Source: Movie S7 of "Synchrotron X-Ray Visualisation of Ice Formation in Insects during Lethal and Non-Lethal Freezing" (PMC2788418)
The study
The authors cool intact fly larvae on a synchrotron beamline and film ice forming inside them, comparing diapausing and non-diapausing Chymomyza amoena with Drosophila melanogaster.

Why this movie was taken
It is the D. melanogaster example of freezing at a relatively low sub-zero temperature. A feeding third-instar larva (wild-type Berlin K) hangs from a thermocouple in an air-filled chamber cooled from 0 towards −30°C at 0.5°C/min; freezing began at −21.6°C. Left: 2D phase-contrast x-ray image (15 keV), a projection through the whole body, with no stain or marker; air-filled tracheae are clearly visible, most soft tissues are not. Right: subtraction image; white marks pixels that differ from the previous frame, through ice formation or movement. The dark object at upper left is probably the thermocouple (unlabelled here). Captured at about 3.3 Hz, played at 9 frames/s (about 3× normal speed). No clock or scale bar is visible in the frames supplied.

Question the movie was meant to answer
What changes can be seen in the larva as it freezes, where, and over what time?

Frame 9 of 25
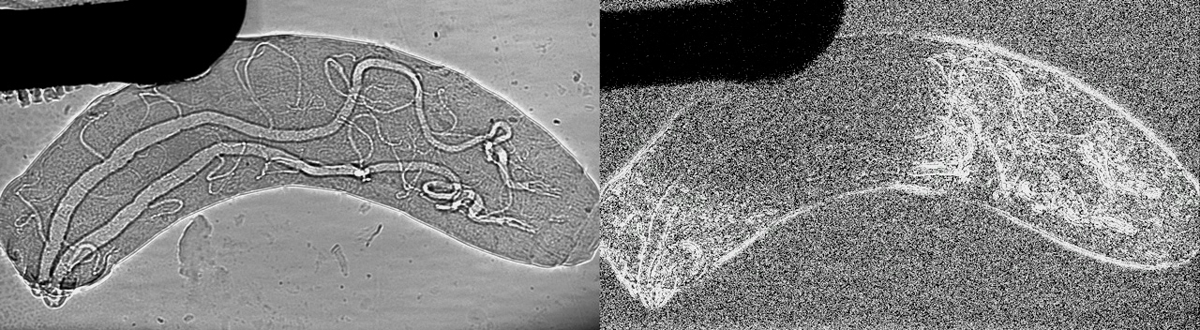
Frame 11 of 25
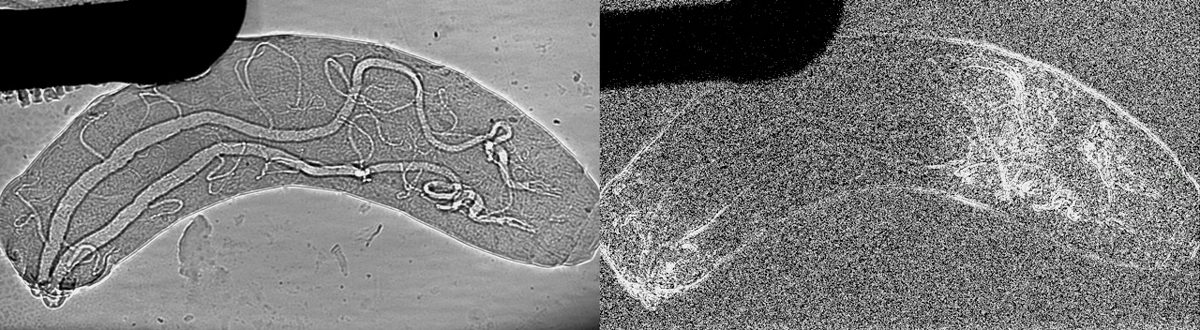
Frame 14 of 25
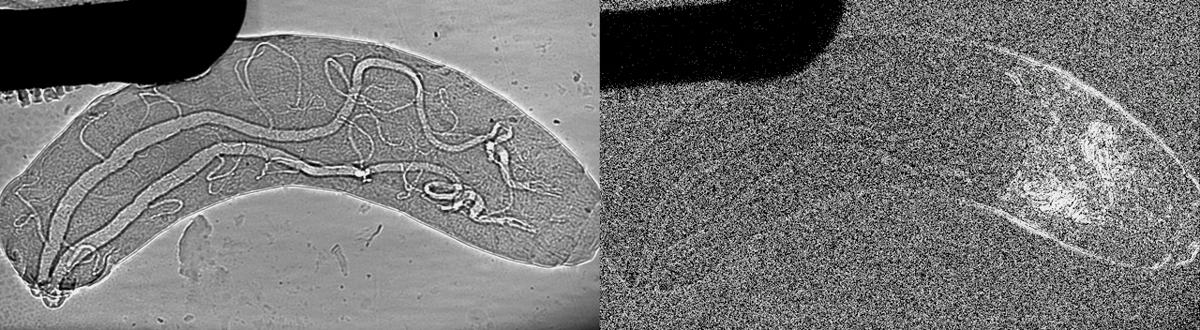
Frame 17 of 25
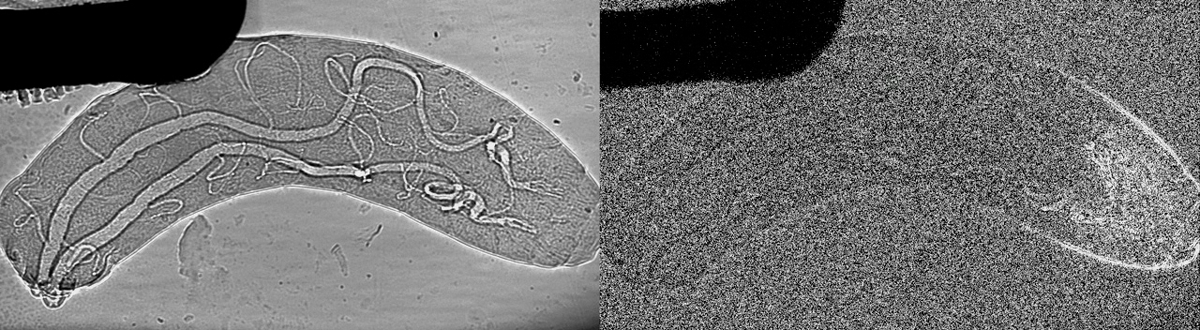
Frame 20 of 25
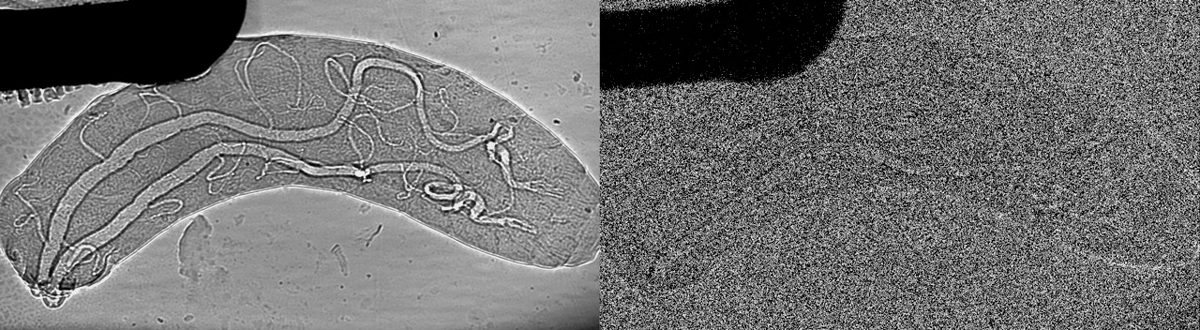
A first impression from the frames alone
Head-tip tissue quietens, then changes again when the travelling belt reaches it. Seen: after the jolt the head-tip interior changes strongly (frames 6-9). It falls close to the air background around frames 11-14, while the belt of change is still among the coils. It then becomes diffusely active again in frames 16-18 before going still in frames 19-20. The head therefore seems to have two bouts: a first one shared with the whole front half, and a second that arrives with the belt. Inference: motion dying away around the held mid-body should only decay, so a second bout favours a travelling local process. That could be thickening of a sparse first ice network, or late displacement of residual liquid into the tip. The notes describe the quietening and the later diffuse change but do not treat them as a two-pulse sequence. Caveat: subtraction contrast may be rescaled between frames.

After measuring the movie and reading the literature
Freezing reaches the fly larva's head twice
As one supercooled fly larva froze, its head tip changed at once with the rest of the front half, partly quietened, and changed again 1-2 seconds later when a slower band of change, moving away from the metal support, arrived.

What cannot be tested comes first: no temperature map or ice fraction exists, so the cause of the second bout is inferred. Only one head tip was available.

When this supercooled Drosophila larva froze, the tissue at the tip of its head changed in two bouts. The first came with the whole visible body. The head then quietened for about a second, not completely, and changed again as a band of activity arrived from behind. In the raw radiographs head-tip change falls from 13.5 to 4.8 grey levels by frame 12, rises to 7.2 at frame 16 and is nearly gone by frame 21.

Part of that rise is movement, because the head is still being pushed forward. After sub-pixel registration, 11 of 11 tip patches are nevertheless more active at frame 18 than at frame 14, with equal air noise, and artificial shifts of that size do not reproduce it. An earlier comparison, frame 16 against 13, is also 11 of 11 but only 8% higher. The peak comes later nearer the tip, from frame 11 to frame 18, at about 22-24 pixels per frame.

The best reading is ordinary two-stage freezing: ice first runs through the body and releases heat, then the remaining water freezes as heat drains, earliest near the thermocouple. In 6 of 6 tip patches the texture moves towards its final pattern by frame 5, before the band comes, which argues against a single late front.

Bands moving away from the thermocouple appear in 3 of 3 other movies opened, but the full burst, quieter spell and return appears in only 1 of 3. That is S4, where 11 of 12 outer-body patches rise again in one pair of intervals; a second pair gave 5 of 12, and the extreme end gave 0 of 4. S5 and S6 show no clear return at the far end. The claim is therefore limited to this head, with partial support from one other larva.

Liquid displaced into the head, or late freezing inside cells, could add to the second bout and are untested. The first reader's rule that motion should only decay is too simple, but the travelling local process is supported.

The paper says freezing proceeds outward and continues throughout, and does not describe two bouts. Figure 4 gives stills and Figure 7 one total duration per larva. The nearest work opened, on supercooled droplets, shows the same sequence at a similar speed. What is left is an insect case of known physics. My searches found no earlier one.

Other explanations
1. Motion only (about 12% for most of the second pulse). For: head motion persists and turns direction. Against: the pulse survives sub-pixel registration and synthetic shifts do not make it. Non-rigid strain within 20-px patches is not excluded; it would itself be local expansion.
2. Display rescaling or compression (about 3%). For: frames 4-5 of the right panel are rescaled and air noise flickers. Against: present in raw radiographs and in noise-matched frames.
3. A single late ice front, the first bout being only a jolt (about 10%). Against: tip pattern approaches its final form from frame 5 in 6 of 6 patches. For: motion in the first bout prevents a clean ice measurement.
4. Residual liquid pushed into the head and freezing there (may coexist, about 10%). For: head moves forward with the band behind it. Flow past landmarks was not measured, so untested.
5. A second, intracellular freezing wave (about 5%). In potato leaf it is diffuse, without a start point, and usually about 10 minutes later, unlike this ordered band; cells are not resolved here, so untested.

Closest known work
Nearest: PMC12289212 (opened), supercooled droplet on a cold substrate: recalescence in tens of ms leaves an ice-water mixture, then a front leaves the substrate at order 0.1 mm/s. Same sequence and similar speed; it is water, with temperatures measured. Left as new: the two bouts and their position-dependent delay in one whole insect.
PMC8300598 (opened): model of suspended droplets, partial freezing then heat-limited front; inward geometry.
PMC6914373 (opened): potato leaf, first ice wave then a later diffuse second event assigned to cells; two bouts, but minutes apart and unordered.
PMC6802181 (opened): x-ray imaging of grapevine buds; freezing propagates from the centre outward over minutes.
PMC2788418 (source, opened): same movie, no two-bout analysis.
PMC5024006 (not opened, abstract): acoustic emission from freezing stems in two phases.
PMC2586655 (opened): search words had no match; not a test.

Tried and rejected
First patch registration started the optimiser with too small a step and gave false zero shifts; redone, and the pulse held. The texture tracking of a check had the same weakness; redone with nearly identical values. Dense optical flow failed its synthetic test for larger shifts. Air-normalised kymographs of S5/S6 are invalid because compression drives air noise to zero; panel kymographs were used. The 17-of-17 count in a check chose maxima after the fact and is dropped. S4 far-end peak picking was confounded by the burst's tail; replaced by registered pairs inside one compression group, whose two frame-pair phases disagree for bins 6-8 (11 of 12 v 5 of 12). Frame 18 v 14 was also higher in 4 of 7 patches at x=350 in S7, where change is at noise level. The tail's frame-10 spike in S7 coincides with a strong change along the tracheae, looks like movement, and was not counted.

